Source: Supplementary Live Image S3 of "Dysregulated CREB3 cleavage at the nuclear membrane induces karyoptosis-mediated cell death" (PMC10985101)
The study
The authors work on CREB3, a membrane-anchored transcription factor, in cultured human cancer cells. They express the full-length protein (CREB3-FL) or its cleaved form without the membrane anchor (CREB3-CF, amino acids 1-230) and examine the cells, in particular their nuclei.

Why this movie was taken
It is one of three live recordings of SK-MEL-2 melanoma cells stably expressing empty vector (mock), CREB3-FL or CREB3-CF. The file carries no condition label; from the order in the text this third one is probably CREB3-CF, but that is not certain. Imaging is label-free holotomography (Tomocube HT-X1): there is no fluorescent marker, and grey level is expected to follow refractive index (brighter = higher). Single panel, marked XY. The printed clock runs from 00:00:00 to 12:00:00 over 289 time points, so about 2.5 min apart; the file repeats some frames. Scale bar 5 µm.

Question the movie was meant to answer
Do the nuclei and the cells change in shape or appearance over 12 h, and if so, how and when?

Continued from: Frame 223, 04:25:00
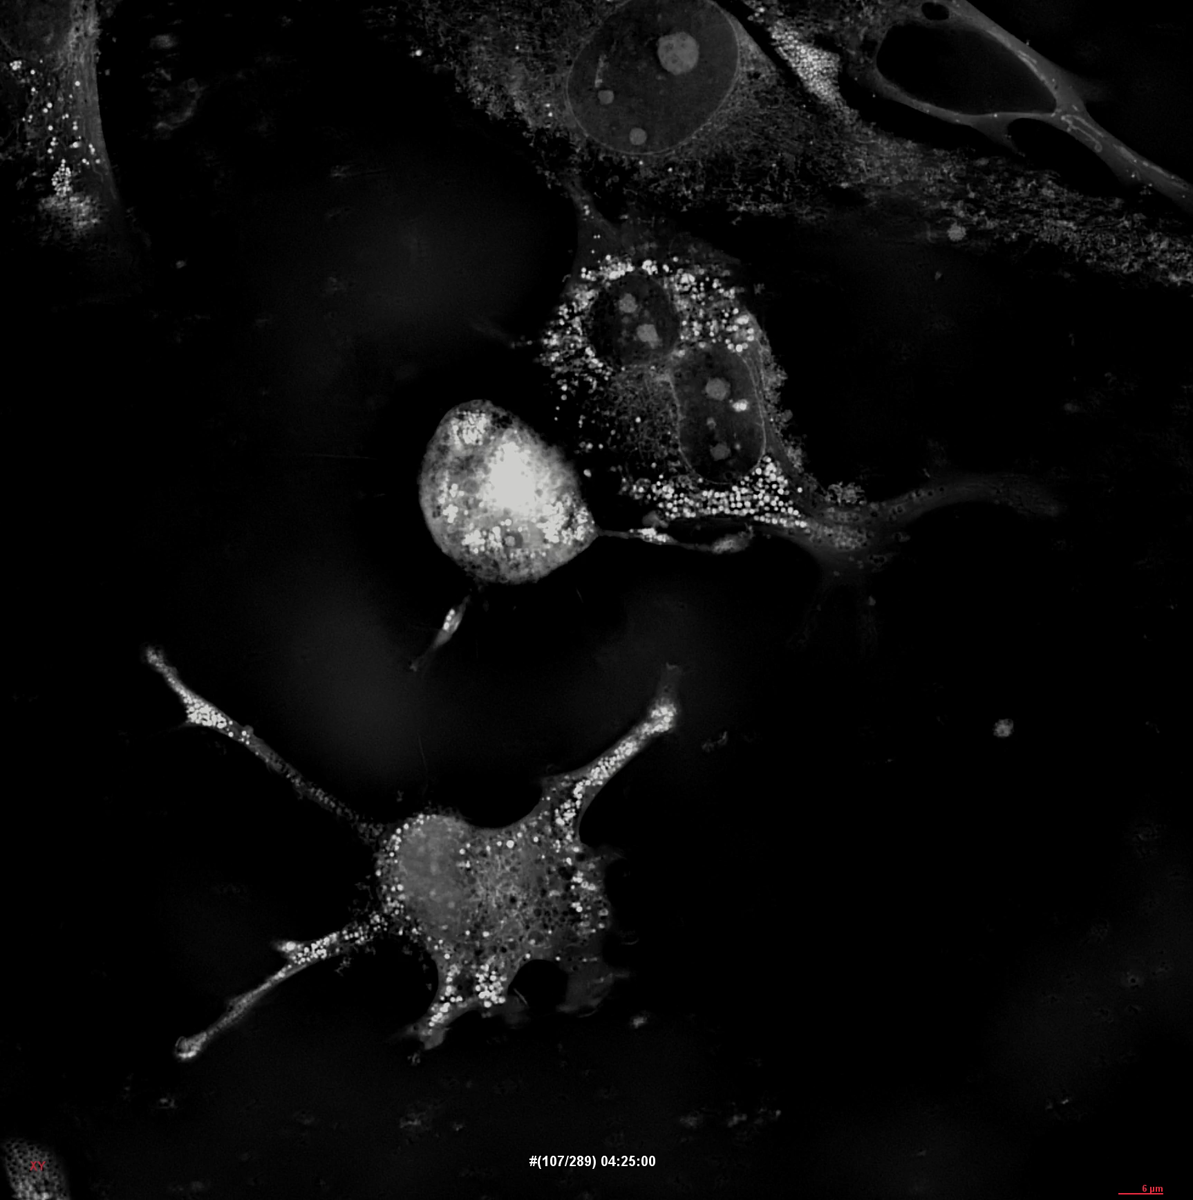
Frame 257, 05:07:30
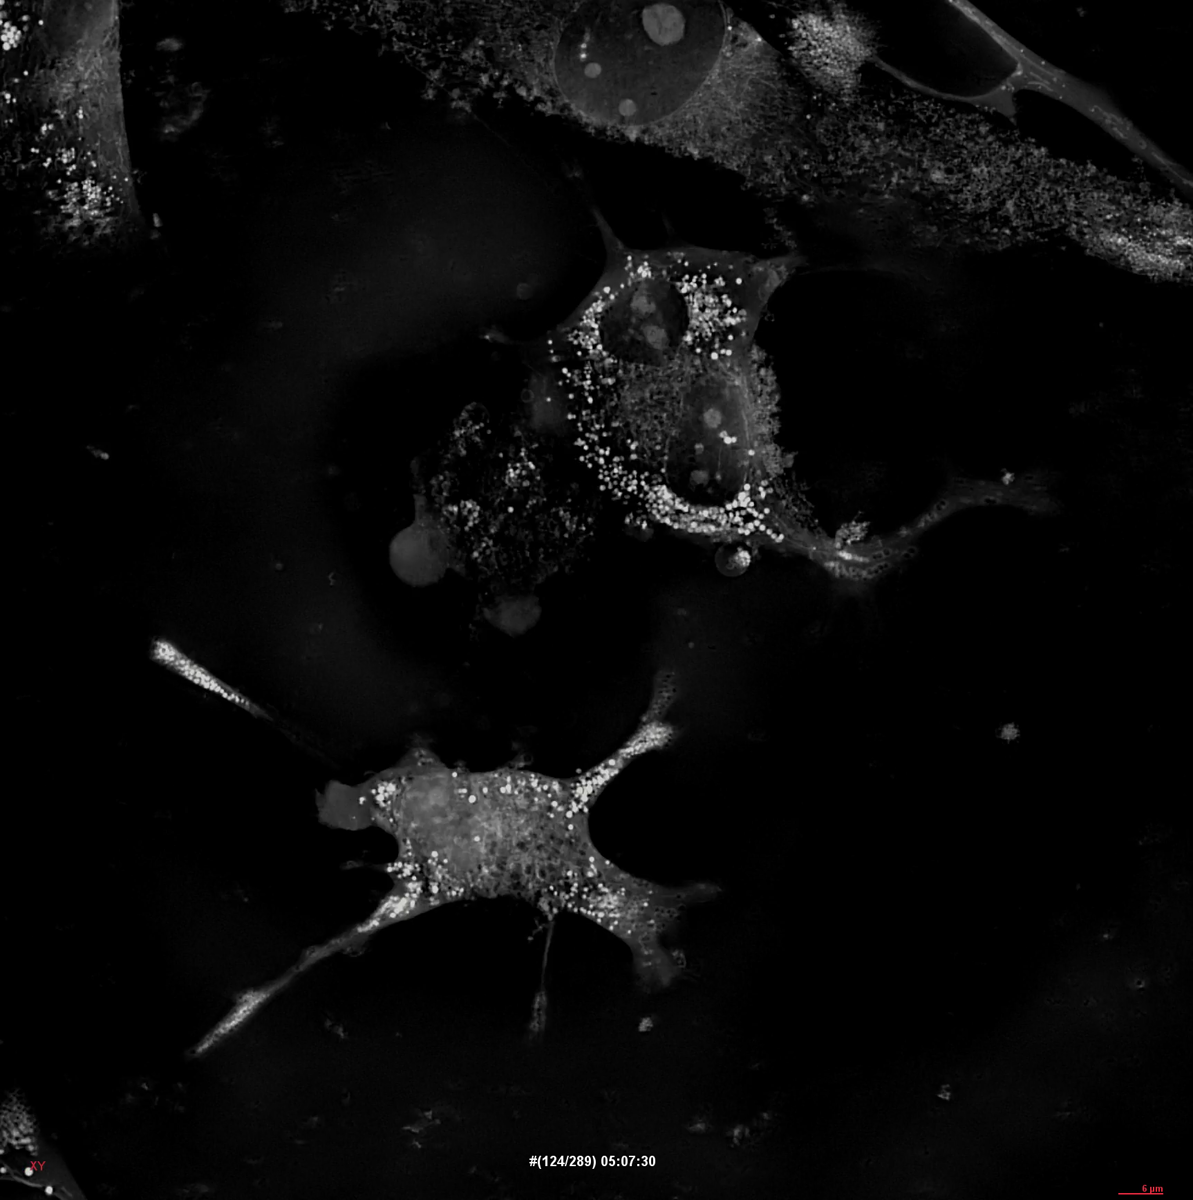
The central cell dies: it swells, then its membrane barrier fails, all within about 5 min. It keeps shrinking until 05:02, although its dense core dims from about 04:40 and dark vacuoles are conspicuous from about 04:47. At 05:05 its profile is suddenly about a quarter larger, with a smooth, granule-free rim, and by 05:07 it has lost nearly all its high-index content, leaving a granular ghost about 20 µm across and smooth pale balloons up to 8 µm wide. Water entry followed by rupture would do this, letting soluble protein leak out while granules remain; in other dying cells, swelling activates the membrane-rupturing protein NINJ1 (PMC10657445). This ends the mitotic reading. Shrinkage, then swelling and lysis, suggests apoptosis turning to secondary necrosis, although other lytic death is possible. No nucleus can be resolved, so how it broke down stays unknown.

The lower-left cell survives and reverses. Its two rear arms thin to almost nothing by about 04:40, leaving granule-packed ends anchored. From 04:55 the body pushes a granule-free lobe toward one and rejoins the other as a thick taper, probably along a surviving tether.

The two-lobed cell's nuclear profiles, touching until about 04:47, now show a narrow gap of cytoplasm between them. Both, like the upper-right nucleus, stay intact.

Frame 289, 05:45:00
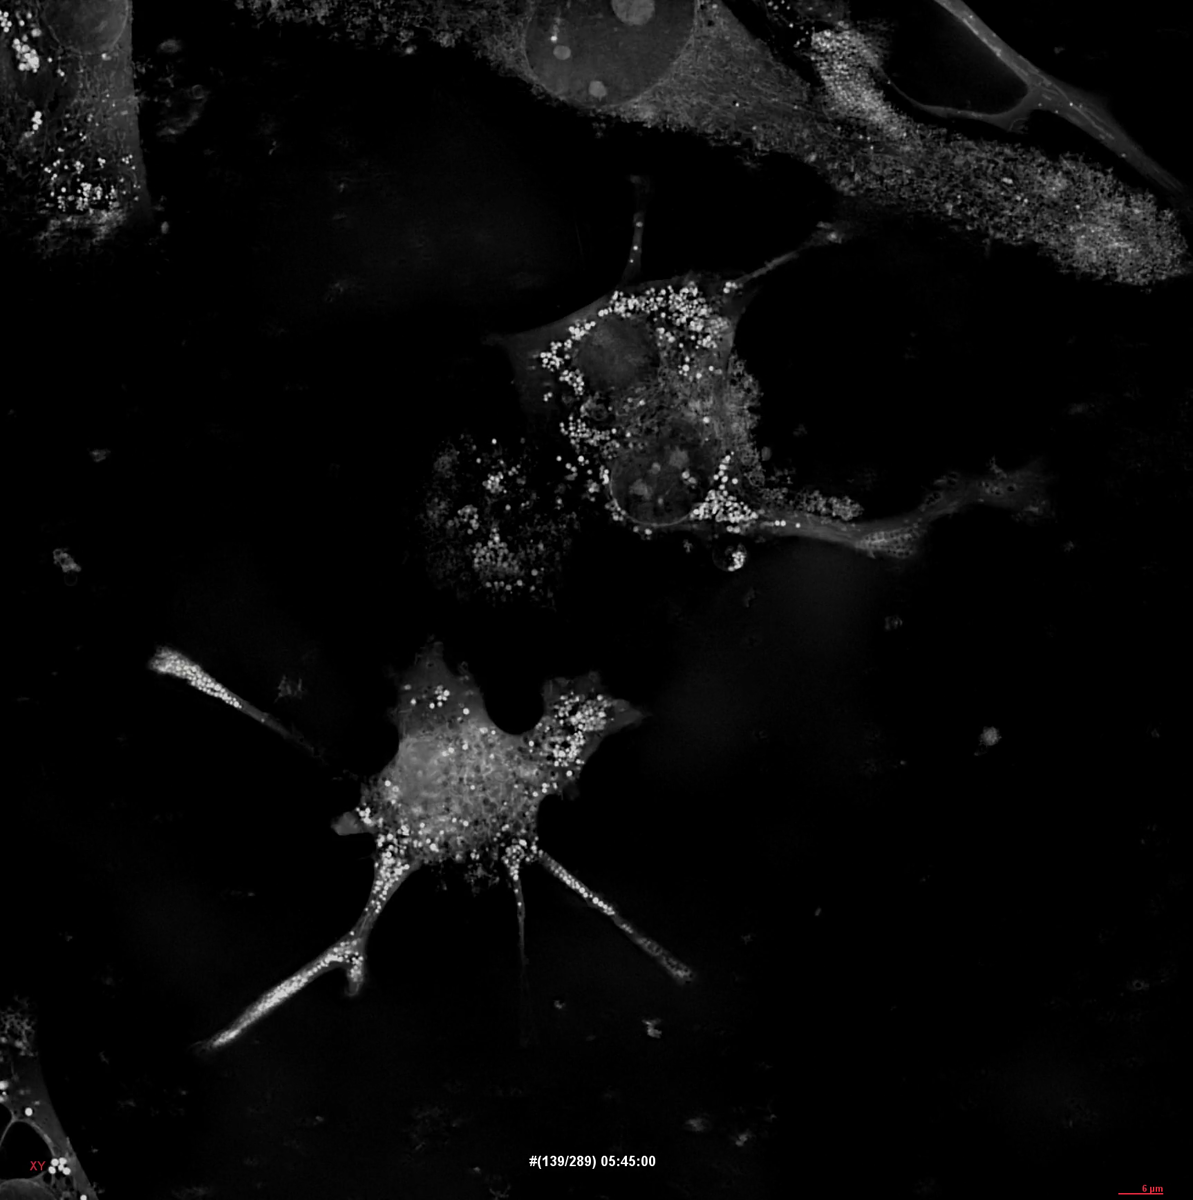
The lower-left cell reverses again and builds its front toward the dead cell. Its fan-shaped foot on the far side starts to collapse by 05:20 and is a granule-filled stalk by 05:27, with its tip still attached. Meanwhile, rounded protrusions sprout beside its upper arm at about 05:20, and the arm is absorbed into a broad, granule-filled lobe. Curled ruffles edge this lobe from about 05:30, and a second lobe fans out by 05:45. Pressure-driven blebs probably open the front before actin assembly broadens it. The body moves about 9 µm that way, drawing its anchored rear arms into thin stalks.

The dead cell's balloons vanish by about 05:20 while its granules persist, supporting membrane rupture.

The two-lobed cell's body hardly moves, though its arms on the side away from the remains thin to stalks. Its nuclei rearrange inside it: the lower one moves about 6 µm to the margin, its envelope sharp, and cytoplasm now separates it clearly from the upper one, which blurs, probably by leaving focus. The upper-right nucleus shifts about 3 µm without rotating.

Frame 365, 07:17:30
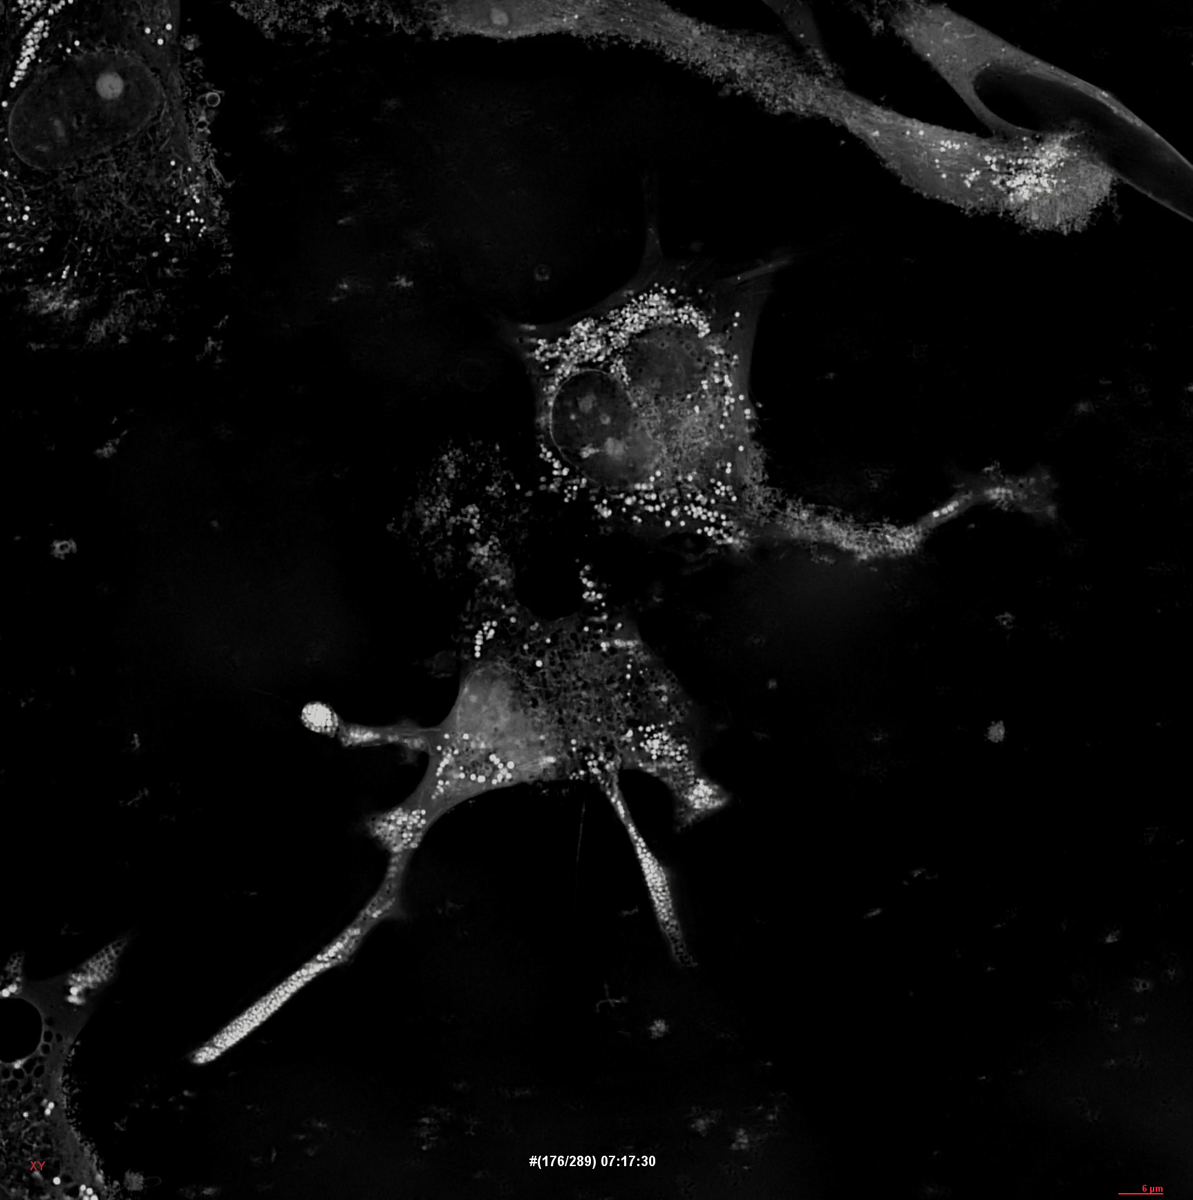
The lower-left cell consolidates a single front toward the dead cell and sheds one rear anchor. Its two front lobes give way to one narrow lobe by 06:15, which broadens, carries ruffles from about 06:47 and thins into a granule-sparse lamella reaching the remains by 07:17; uptake of the remains is not shown. The arm on its outer side thickens while its tip holds until about 07:12, then recoils over 20 µm into a granule-packed club by 07:17. Adhesion probably failed under forward pull, since the smooth zone likely to be the nucleus advances about 9 µm. The longest rear arm stays anchored.

The two-lobed cell's nuclear profiles go from stacked to nearly side by side, mostly after 06:30. The sharply outlined, nucleolus-rich profile is the former lower one, still carrying its short bright inclusion but now off the margin, so the pair turned together by roughly 70°. Both persist.

The upper-right nucleus slides almost out of the field as its cell draws in its tail. Another oval, intact nucleus enters at the upper left.

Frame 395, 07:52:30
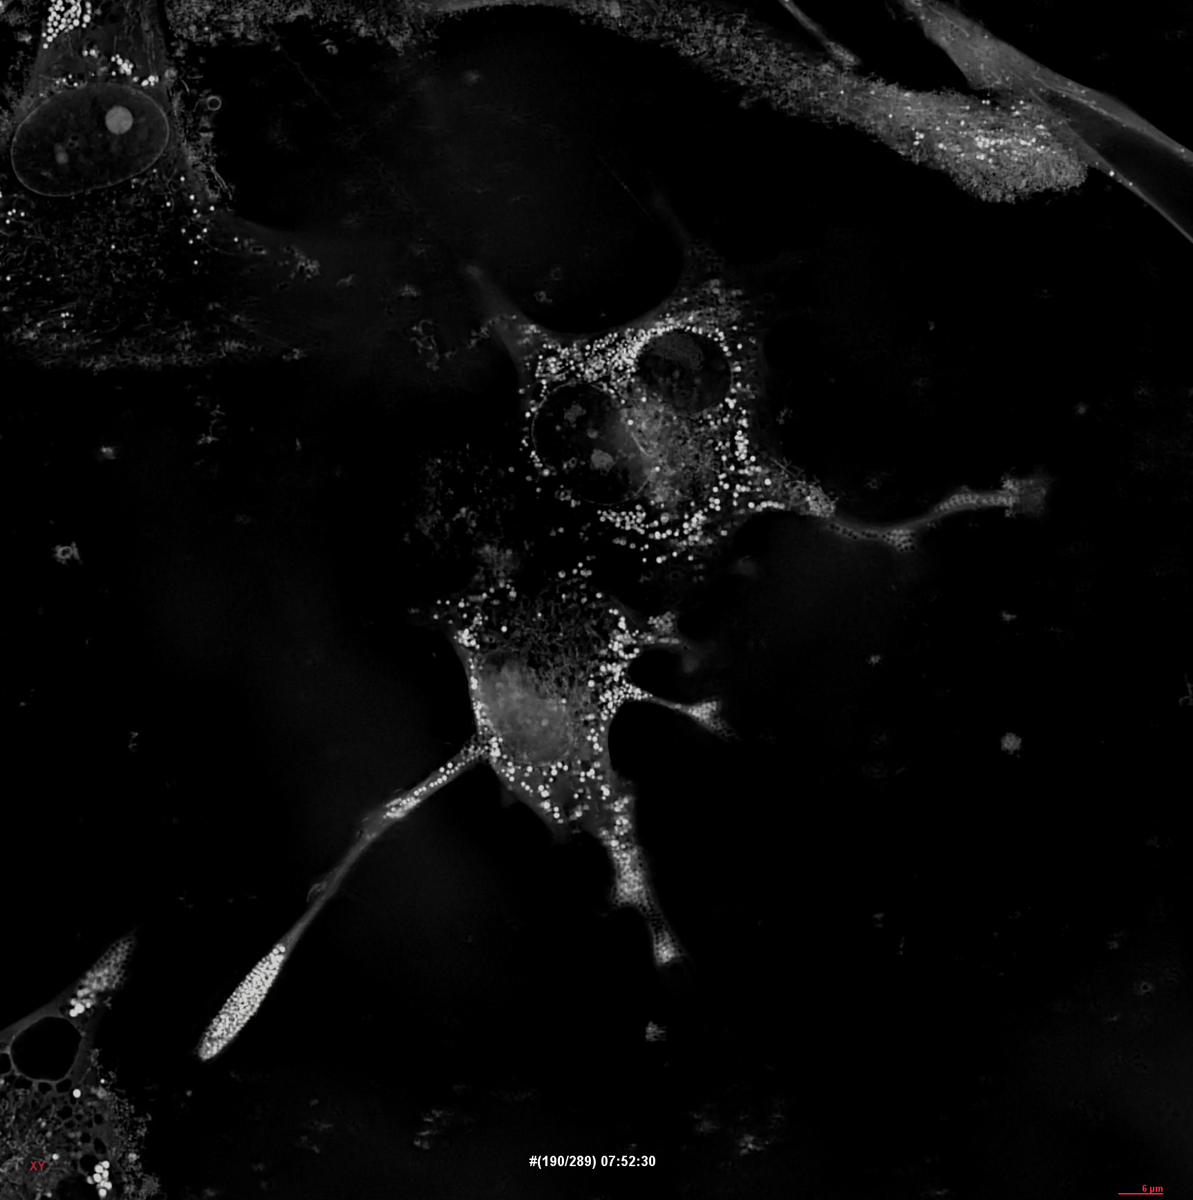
The lower-left cell finishes taking in its outer arm, then loses its clear front. The recoiled club shortens by 07:22 and becomes a granule band along the flank by 07:30, which tightens into a smooth edge as the body narrows. A fan-shaped lamella on the side facing the two-lobed cell peaks near 07:30, then withdraws. From about 07:40 a new lobe pushes out between the rear arms, and granules enter it by 07:52. Probably protrusion switches sites while both arms still hold. The longest arm's tip stays fixed as its shaft thins and granules crowd into a spindle; the shorter arm refills with granules from its base.

The two-lobed cell now shows two sharply rimmed nuclear profiles with granular cytoplasm between them. This favours two nuclei, although a bridge outside this plane could join them. Focus explains at least part of their sharper rims; neither fragments. From about 07:30 the smaller one holds a broad, wedge-shaped dense mass where two separate nucleoli showed earlier, perhaps merged nucleoli or a different plane through them. The upper-left cell, its nucleus intact, sends a faint lamella toward this cell.

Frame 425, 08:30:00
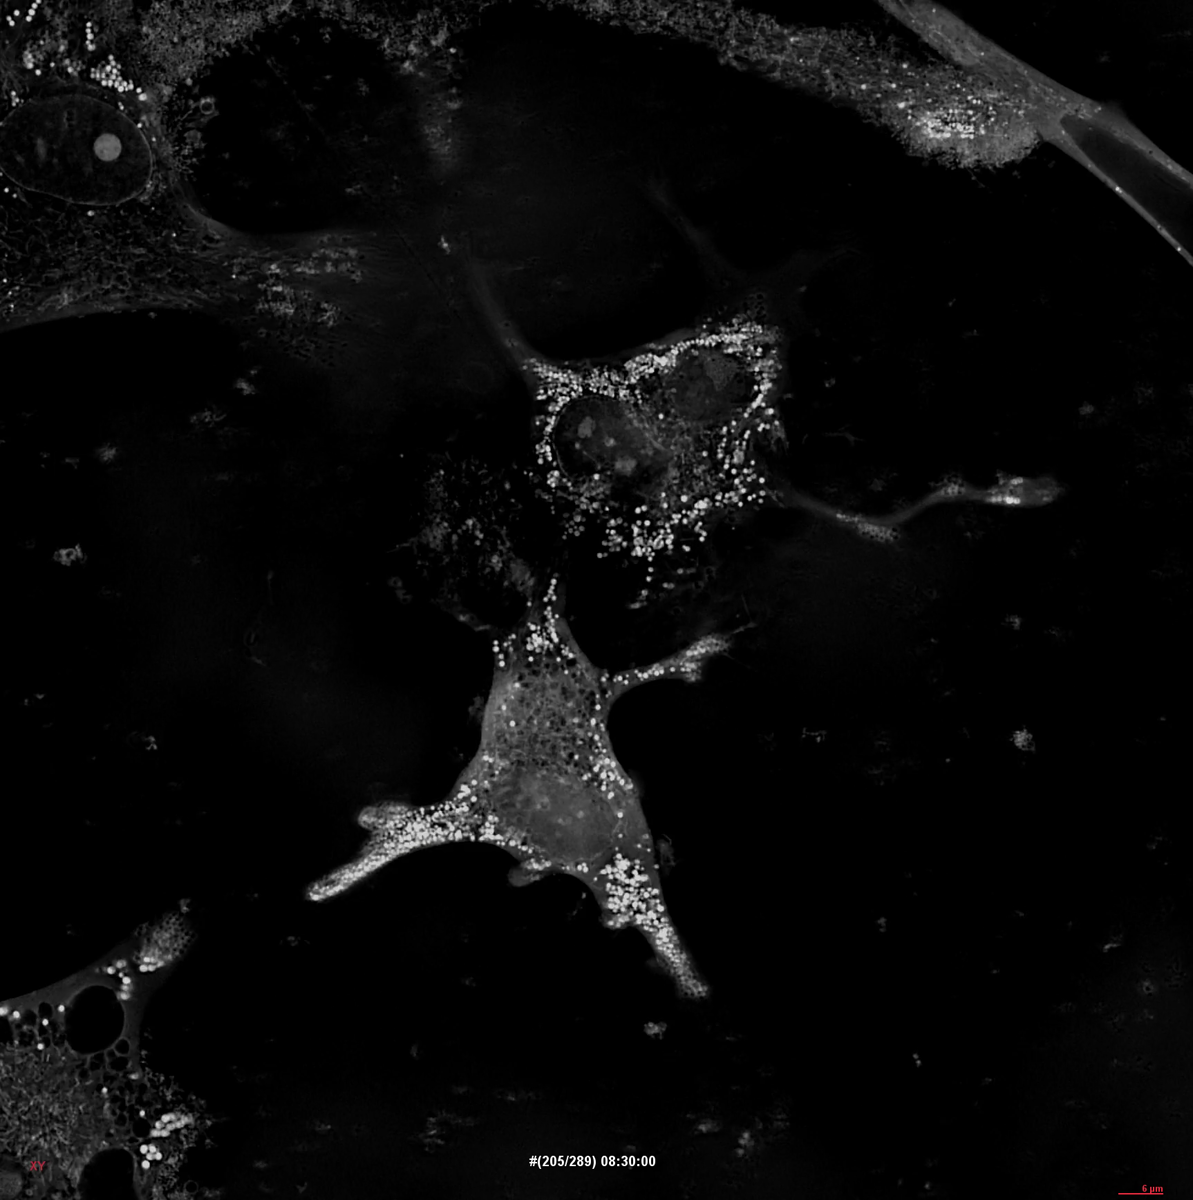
The lower-left cell turns away from the dead cell as its longest anchor fails. That arm's tip slips from about 07:55, then snaps in between 07:57 and 08:00, roughly 30 µm in all, packing granules into a club as expected for adhesion loss followed by actomyosin recoil. It then almost stops, so a new attachment has probably formed. Its narrow neck thickens as granules redistribute, giving a short, tapered arm by 08:17. The other rear arm shortens by 08:00, then fills with granules and lengthens roughly 10 µm, while the side facing the remains narrows to a point. A single bleb appears between the arms at 08:00 and is gone by 08:05.

The nucleus moves about 14 µm toward the rear arms, over half of it by 08:05, so traction probably now favours that side. Its oval outline and small nucleoli become clearer. Dark vacuoles also emerge beside it, though body thickening or focus could expose existing ones.

The two-lobed cell's nuclear profiles stay separate, their centres 15-18 µm apart throughout. Both persist, as does the upper-left nucleus.

